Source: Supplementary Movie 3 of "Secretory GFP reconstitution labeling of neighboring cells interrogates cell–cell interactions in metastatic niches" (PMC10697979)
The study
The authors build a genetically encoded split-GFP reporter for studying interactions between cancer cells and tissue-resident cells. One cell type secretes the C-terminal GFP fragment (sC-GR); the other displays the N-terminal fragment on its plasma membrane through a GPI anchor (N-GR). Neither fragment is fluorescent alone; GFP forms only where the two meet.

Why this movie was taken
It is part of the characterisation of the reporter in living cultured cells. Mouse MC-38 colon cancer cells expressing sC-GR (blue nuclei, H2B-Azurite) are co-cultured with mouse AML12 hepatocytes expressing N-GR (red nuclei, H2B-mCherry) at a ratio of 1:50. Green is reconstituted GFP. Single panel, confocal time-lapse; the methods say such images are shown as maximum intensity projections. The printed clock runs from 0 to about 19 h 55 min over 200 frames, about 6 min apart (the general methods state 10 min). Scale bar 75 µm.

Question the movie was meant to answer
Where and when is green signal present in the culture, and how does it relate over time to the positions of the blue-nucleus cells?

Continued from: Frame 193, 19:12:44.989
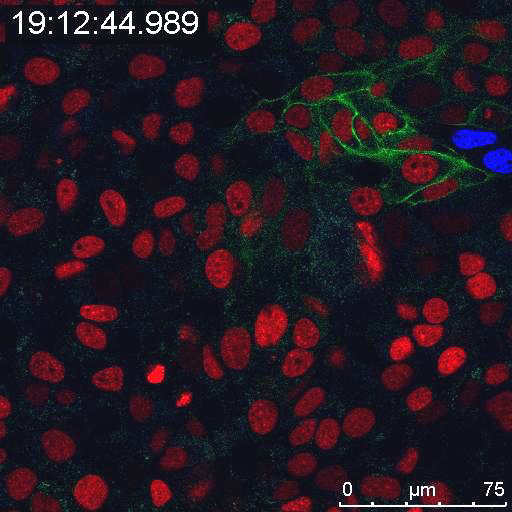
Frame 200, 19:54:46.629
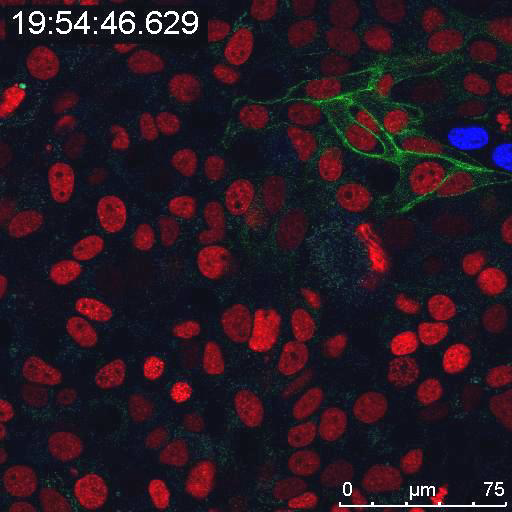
The MC-38 daughters pause beside the hepatocytes they have labelled, so the movie ends with GFP concentrated near the cancer cells and along their earlier route. Their nuclei shift only about 3 µm each, and the rear one rounds from elongated to oval. The hepatocyte border that converged on them extends and sharpens, by 19:36, into taut GFP lines reaching the field edge. Behind it, a narrow gap opens into a lens-shaped, outlined cell. Membrane movement, more than new labelling, probably explains this; most distant hepatocytes stay dark, consistent with local, lasting exposure.

The hepatocyte delayed in metaphase has completed division: its two chromatin masses, about 16 µm apart, swell into round, textured nuclei, so the delay was resolved. The GFP-bordered hepatocyte touching the cancer cells is in mitosis: its condensed chromosomes are scattered from 19:18 to 19:42 and drawn into a compact cluster by 19:54, with GFP still along its edge, so contact with them has not stopped it entering division. A distant unlabelled hepatocyte also condenses by 19:54.

The very large nucleus keeps its lengthwise bands without dividing, beside a faint granular area that is probably its own autofluorescent cytoplasm, supporting a folded interphase nucleus.

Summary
MC-38 cells secrete sC-GR, and AML12 hepatocytes hold N-GR on their membranes, so GFP should form on hepatocytes that capture enough secreted fragment. One MC-38 cell starts among dark hepatocytes. A faint local haze from about 1:48 becomes clear membrane label by 3:42 and outlines whole hepatocytes by 5:48. A second MC-38 cell crosses from about 2:36; GFP begins to rim cells on its path at about 4:00 to 4:12, as it leaves. An MC-38 cell, probably the same one, returns by 5:18, and its new neighbours show faint outlines by 7:06. The first nucleus becomes rounded and clumped, then disappears by 6:54; a blurred glow nearby at 7:48 to 7:54 suggests something of it remains just out of the imaged depth. Label there lasts for hours while fragmenting and dimming. The returned cell divides at about 8:00 to 8:12. Its daughters stay among increasingly bright hepatocytes until about 16:00, then migrate, leaving labelled cells behind. Hepatocytes divide throughout, including labelled ones touching the cancer cells. Capture, refolding and chromophore maturation probably explain the delay; anchored GFP explains the persistence. In a related contact-dependent, membrane-anchored split-GFP system, signal was first seen 5 h after contact and spread over the receiving cell's membrane [PMC7468259].

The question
The movie answers this partly, though the regional pattern is clear. GFP is absent around the cancer cell at 0:00, surrounds it by 5:48, and later lies on hepatocyte membranes near MC-38 cells or where they have been (9:06, 15:18, 19:54). Label trails an MC-38 cell's arrival by roughly one and a half to two hours and outlasts departure, so it maps recent exposure better than current position. At 19:54 it reaches roughly 100 µm behind the pair, while most distant hepatocytes stay dark. Because few cancer cells are seen and there is no non-secreting control here, the movie cannot separate contact from diffusion, exclude sources outside the volume (the first cell may be one), or show that every dark hepatocyte carries N-GR.

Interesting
First, labelled hepatocytes divide and both daughters stay outlined (9:48, 11:24, 13:48 to 15:18). Inherited label could include cells never directly exposed. I am fairly confident of persistence, less of inheritance alone; remove the MC-38 cells, track lineages and measure GFP per daughter.

Second, label fades unevenly: the labelled share of the area around the first cell's site falls from about 16% near 8:00 to 5 to 8% after 13:00 and about 2% at the end, while hepatocytes around the pair brighten. Continued supply may be needed to offset internalisation, shedding or dilution by division, though cells moving out of the area or the imaged depth may contribute. The fading is clear, its cause uncertain. Washing out sC-GR and following GFP with endosome markers, with and without division blocked, would test this.

Third, after migration resumes, hepatocytes reoccupy the vacated pocket (17:42) and taut GFP borders converge behind the pair (19:12 to 19:54). Cancer cells may pull on neighbours, or hepatocytes may close the space actively. The reoccupation is fairly secure, the force speculative. A uniform hepatocyte membrane marker, traction imaging and local laser cuts could distinguish these.

